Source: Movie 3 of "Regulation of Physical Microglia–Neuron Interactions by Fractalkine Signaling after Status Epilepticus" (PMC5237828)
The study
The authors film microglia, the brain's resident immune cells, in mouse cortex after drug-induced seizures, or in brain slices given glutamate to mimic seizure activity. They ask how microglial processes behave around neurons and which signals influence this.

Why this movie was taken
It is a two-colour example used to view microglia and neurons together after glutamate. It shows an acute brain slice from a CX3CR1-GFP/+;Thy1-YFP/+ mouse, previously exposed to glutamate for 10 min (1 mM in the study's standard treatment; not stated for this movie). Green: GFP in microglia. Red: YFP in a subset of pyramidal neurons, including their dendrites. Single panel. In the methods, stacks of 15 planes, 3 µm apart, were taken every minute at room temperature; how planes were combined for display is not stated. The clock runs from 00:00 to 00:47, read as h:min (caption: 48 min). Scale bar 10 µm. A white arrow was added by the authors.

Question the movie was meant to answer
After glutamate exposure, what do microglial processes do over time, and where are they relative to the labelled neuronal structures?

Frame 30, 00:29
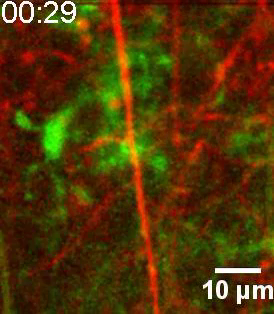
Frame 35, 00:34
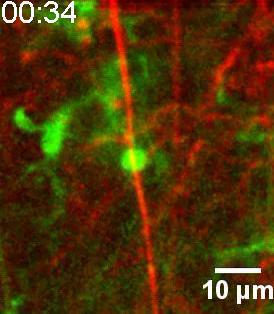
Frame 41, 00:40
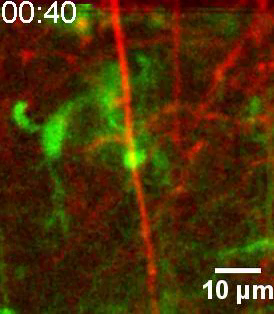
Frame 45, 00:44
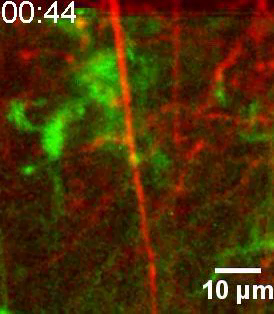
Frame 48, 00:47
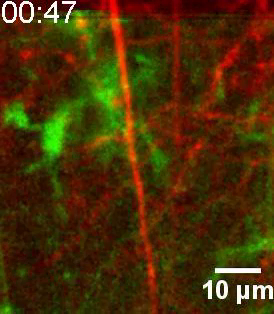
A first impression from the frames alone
Several microglial processes converge on one point of a dendrite, compact into a ball, then disperse within about 20 minutes. Seen: separate GFP tips lie on both sides of the trunk at 00:28-00:30. They are replaced by one compact focus by 00:32, about 5-6 µm wide at 00:34, which holds to about 00:38, shrinks from 00:40 and is essentially gone by 00:47. The bright part of the microglia does not move and the trunk stays continuous. Established: purine gradients acting through P2Y12 can attract microglial processes, and injury-directed convergence is well known. Unusual: this gathering is spontaneous, small, late (about 25 min into the recording), self-ending and without visible damage at the target. Inference: a brief point source of attractant, such as ATP or ADP, switched on in or near this dendrite after the glutamate exposure.

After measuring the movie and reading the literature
Microglial arms briefly gather on a dendrite
After a glutamate pulse, fine arms of brain immune cells gather into a ball about 6 micrometres wide on a nerve-cell branch and leave within about 20 minutes, which is the very event the authors filmed, named and pictured.

The cause of this event cannot be tested here: no ATP sensor, calcium signal, P2Y12 block or raw stack goes with the film, and it shows one event on a labelled dendrite.

That event is real. For 25 minutes the stretch of dendrite below the side branch carries no bright GFP. From frame 26, small microglial tips appear around the branch point and on both sides of the trunk. Signal 4-10 µm away rises first and then drains while the middle climbs to saturation. By frame 34 there is one round body, 5.5-5.8 µm across; it holds to about frame 39 and is gone by frame 47. It far exceeds 150 random sites in the same film (131 against at most 51). The visible cell body and dendrite do not shift, and the trunk stays continuous. Against a tidy account, total signal is not conserved, the surround does not refill when the ball dissolves, and the centre is clipped.

The first reader thought this unusual. It is the subject of the paper. The authors call it microglial process convergence, and Figure 5d,e shows this field at about frames 31 and 35. Their text describes spontaneous, transient aggregations, 2-8 µm wide, from one to four microglia, continuing for hours after glutamate. Gathering here takes about 6-7 minutes, near the plotted 4-6. Elsewhere in the paper's movies, 13 of 16 arrow sites score at or above the 92nd percentile of random places. Of 12 that end before the film does, 11 fade within 16 frames and one lasts 29. One of those sites lies in a CX3CR1 knockout slice. Those movies carry no neuron label, so dendrite contact repeats in none that I could test.

A brief local purine source is also the authors' model (Fig. 9). Their evidence is at population level: glutamate raises events from about 4 to about 14 per 30 minutes, NMDA receptor block prevents it, and P2Y12 loss nearly abolishes events. Whether this dendrite released ATP is untested, and events at a lower rate occur without glutamate. I rate the interpretation partly supported.

The nearest other paper opened, PMC4916329, shows processes drawn to swollen axons and retracting later. The earlier report on dendrites, PMC4323526, could not be opened.

Only the ending goes unplotted. GFP gathers about 22 µm away as the ball dissolves, once and diffusely, possibly by chance. The finding is accurate and already reported from this very event.

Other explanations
1. A cell or process drifting through focus (0.02). For: flat display, 3 µm planes, total signal not conserved. Against: tips arrive from both sides, surround empties as centre fills, soma and dendrite stay put. Raw stacks would settle it; not available. 2. Attractant from an unlabelled neighbour (axon, spine, astrocyte) beside the trunk (about 0.4 for the source). For: YFP labels a subset of neurons; 1 event only. Against: focus centred on the trunk; carbenoxolone and fluoroacetate did not lower event numbers (text). 3. Injury or debris (0.05). For: slice tissue, excitotoxic drug. Against: trunk continuous, width unchanged; neurons and dendrites still show calcium responses to repeated glutamate (Fig. 4). 4. Baseline event unrelated to glutamate (about 0.3 for any single event). For: about 4 events per 30 min in controls against about 14 (Fig. 2); about 5-6 basal in both genotypes (Fig. 6f). Against: the excess after treatment. 5. Display artefact (<0.01): flat whole-frame values.

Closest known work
PMC5237828 (source, opened): same event, same explanation; dispersal time not plotted. PMC4916329 (Kato 2016, passages opened), nearest other paper opened: repeated stimulation draws microglial processes to swollen axons through ATP and glutamate release, and they retract after membrane potential recovers; it differs in being on axons, with swelling, and reports no gathering on dendrites. PMC8128155 (review, passages opened): convergence on axons and somata. PMC4323526 (Eyo 2015, low calcium, dendrites): could not be opened; known only from its title and the source's description. Left as new: nothing in the finding itself, only the unplotted ending.

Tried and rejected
Drift in the plane, splice, repeated frames and global brightness. Trunk damage or swelling: none seen. My first lifetimes at the 16 arrows missed several arrowed balls, and checks searched at the arrow tails by error; only a check is used for counts, the others only as off-target control. A check finds four arrow sites in Movie 2, while its caption speaks of three events. In a check, three arrow sites are no stronger than many random sites, four run to the end of the film, and one ball outlasts 16 frames, so short lifetime is common but not universal. This event's 13 frames lies within the range there (2-29 among closed traces). The late second gathering is single and diffuse. Literature searches on focal ATP release and microglia gave nothing closer.

